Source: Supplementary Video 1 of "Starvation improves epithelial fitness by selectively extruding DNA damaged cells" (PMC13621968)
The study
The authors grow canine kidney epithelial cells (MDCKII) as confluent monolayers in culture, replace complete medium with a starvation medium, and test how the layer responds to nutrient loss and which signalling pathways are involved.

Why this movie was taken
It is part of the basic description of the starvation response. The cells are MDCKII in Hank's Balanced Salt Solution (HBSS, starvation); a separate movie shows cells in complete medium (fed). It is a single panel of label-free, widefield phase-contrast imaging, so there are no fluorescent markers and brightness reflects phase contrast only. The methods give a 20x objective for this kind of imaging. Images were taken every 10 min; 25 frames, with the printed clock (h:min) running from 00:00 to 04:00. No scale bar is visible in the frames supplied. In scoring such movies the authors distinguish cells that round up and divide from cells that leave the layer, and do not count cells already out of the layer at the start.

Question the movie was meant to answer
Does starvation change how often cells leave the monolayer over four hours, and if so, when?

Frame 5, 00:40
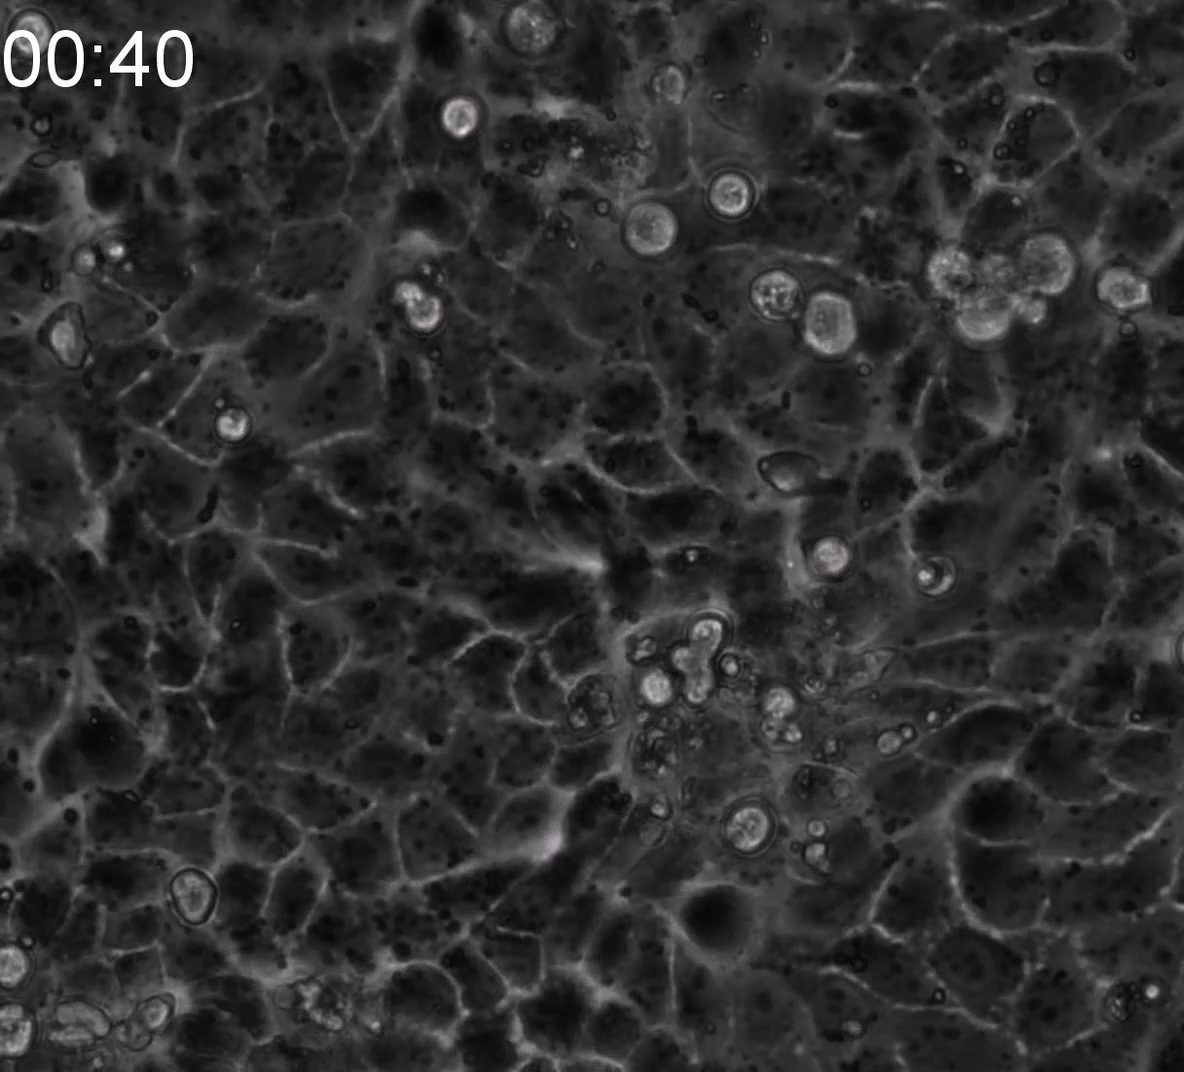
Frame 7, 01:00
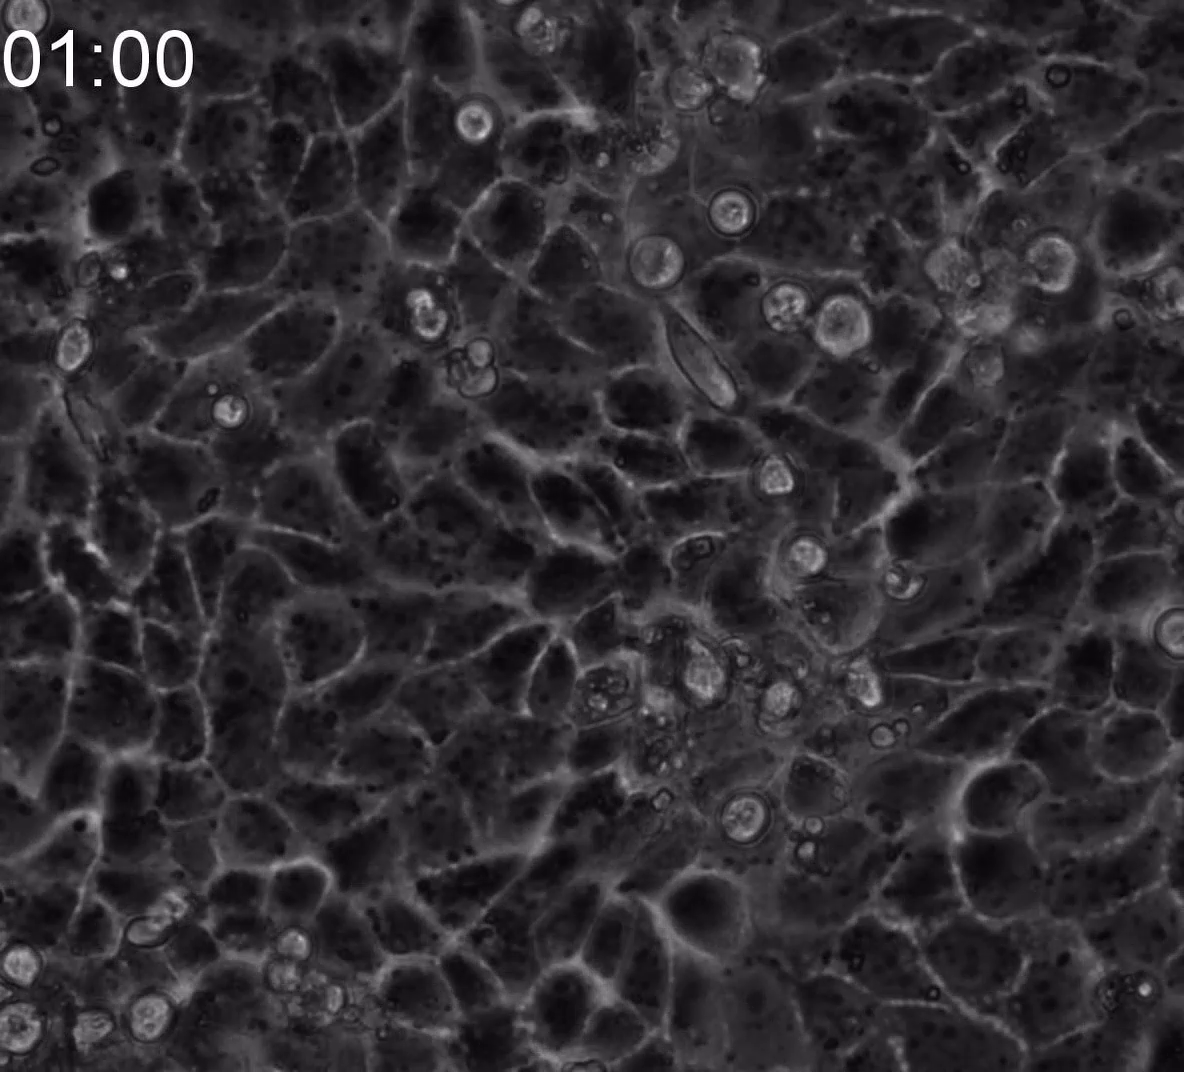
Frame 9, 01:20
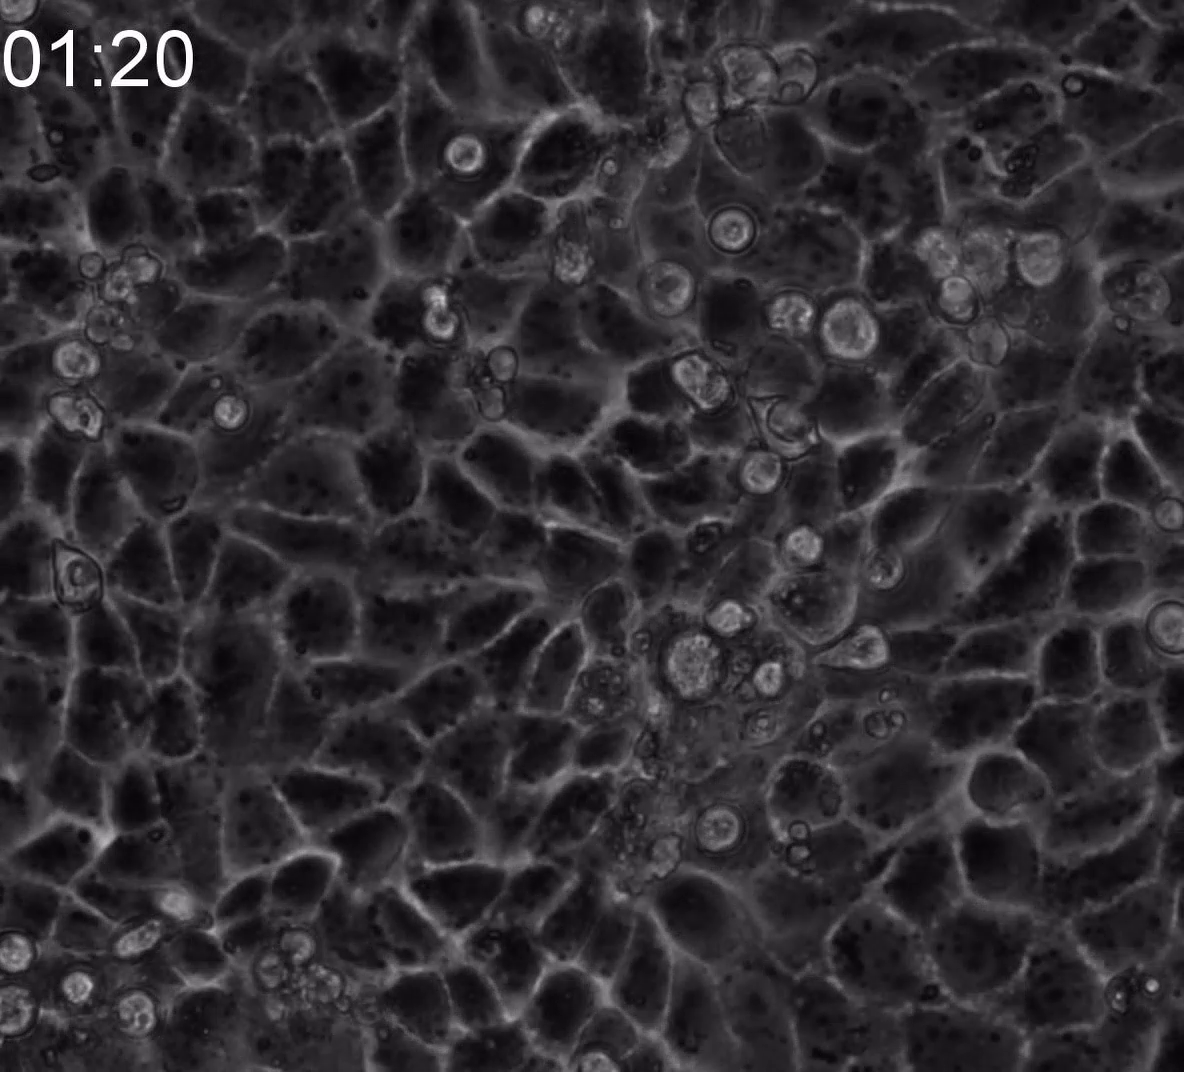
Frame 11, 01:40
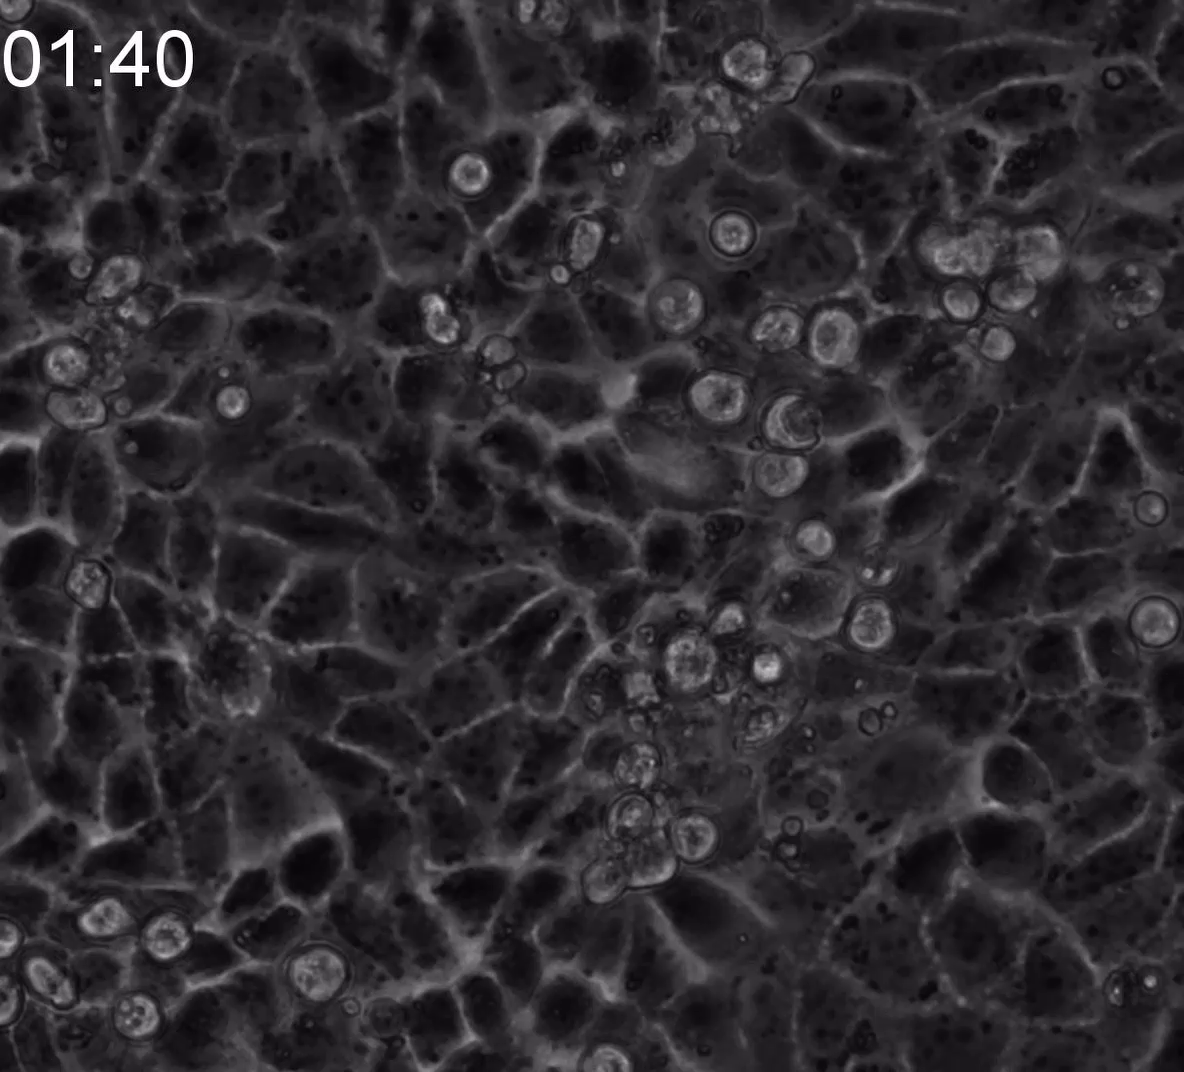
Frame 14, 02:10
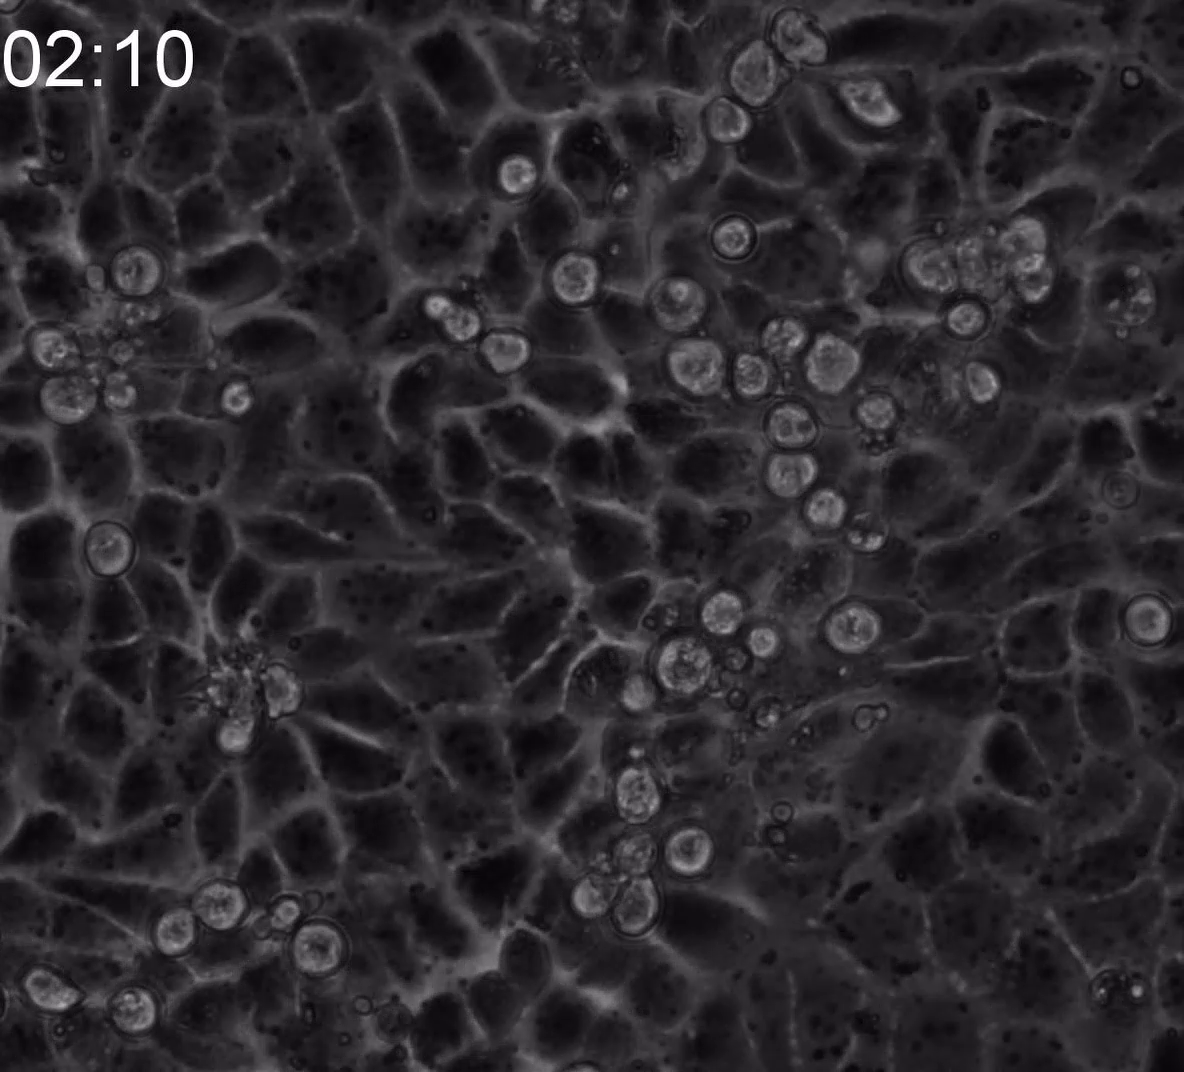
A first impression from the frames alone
Cell loss is a delayed, self-limiting burst rather than a steady drain. Seen: no traceable exit by 00:20. Many scattered exits follow between about 00:30 and 02:10, the last clear one is near 02:50, and none can be traced to 04:00 although starvation continues. Inference: a lag followed by an end suggests either a finite pool of susceptible cells or adaptation of the survivors (for example autophagy, or relief of crowding). Simple progressive depletion would predict rising loss. The medium change could itself be the trigger. Shed bodies collecting on the layer may hide some later exits.

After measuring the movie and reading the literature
Starved kidney cell sheet sheds one brief wave
In one film of a starved kidney cell sheet, about 42 cells popped out, nearly all within the first two hours and none that could be traced in the fourth, a self-limiting wave that the source paper already reports and names.

The test that would settle why the wave ends, starving the same sheet a second time, cannot be run here and I found no report of it in the parts of the paper I read. One check also came out less clean than I first wrote: recounted at every 10 min frame, the fed film declines too.

In the starved film I traced about 42 cells from flat origin to rounded or fragmenting body. About 18 began in the first hour, 19 in the second, 4-6 in the third and none in the fourth. The fed film gave about 15: roughly 5, 5-6, 3-4 and 0-1. So starvation nearly triples the losses in these two fields, but the near-absence of loss in the last hour is common to both and cannot, from these films alone, be called a starvation effect. These are hand counts by one unblinded observer, without correction for cell number. Three automated counters failed on visible bodies.

The first reader was close. One cell is already lifting at 00:20 and the last clear onset is at 02:40, rounded by about 03:20. Later bright bodies are floating. Layer contrast falls by 30-40%, which may hide a few late events. Two other starvation films are too small to show a wave, and between them hold three late events: two cells collapsing at about 03:20-04:00 and one blebbing at 03:50. The stop is therefore not absolute across preparations.

The source paper reports the result directly: a single wave peaking at two hours and back to baseline at four, counted hourly in 36 fields, with a second cell line. It states that complete-medium change does not cause it, that glucose or glutamine prevents it, and that blocking stretch channels does nothing. Leaving cells carry DNA-damage markers, and p53 knockdown reduces the wave. The authors suggest that removal of these cells may explain the self-limit. That brake is inference; adaptation of the survivors remains open.

No figure image could be opened, so all of this rests on text and legends. The nearest outside paper I opened links low energy to extrusion in the same cells, without a starvation wave in the passages read. What is left as new is 10 min timing in one field, which is of little interest.

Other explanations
1. Survivors adapt (0.25 as main brake). For: survivors flux LC3 and fewer are in the cell cycle. Against: ULK1 inhibitor, chloroquine and bafilomycin do not change extrusion rate, though those tests do not address stopping. Untested.
2. A general decline after any medium change or start of filming (0.07 as main cause). For: the fed film also goes from about 5-6 exits an hour to 0-1. Against: about a third as many exits; authors' complete-medium control and nutrient rescue.
3. Relief of crowding (0.05). For: density falls as cells leave (inference). Against: gadolinium and GsMTx4 have no effect; exits not confined to crowded regions.
4. Late exits missed because contrast falls or bodies cover the layer (under 0.1 as the whole cause). For: contrast down 30-40%. Against: open layer readable; authors report return to baseline.
5. Mitosis counted as exit (under 0.05). Bodies stay out and do not re-spread as pairs.

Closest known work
PMC13621968 (source, opened): same movie, same wave, same finite-pool suggestion; hourly scoring against my 10 min onsets.
PMC12571905 (opened, passages), nearest outside paper: in MDCKII, low ATP selects crowded cells for extrusion, oligomycin raises extrusion and extra glucose lowers it; no starvation wave in the passages read.
PMC11267454 (opened, passages): starved sea anemones shrink and lose cells over weeks; not an hours-long wave.
Other hits in checks seen as abstracts only (e.g. PMC12872001, autophagy timing under starvation).
Left as new: only 10 min timing in one field.

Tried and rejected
Automated counting by blobs, refractile mask and ring template: all failed on bodies plainly visible. Draft claim that the fed film has no cut-off: withdrawn after the full 10 min recount. Late bright bodies as exits: rejected, drifting or defocused. media-9 as a replicate of the wave: too few events, and its layer contrast rises from about 01:30.

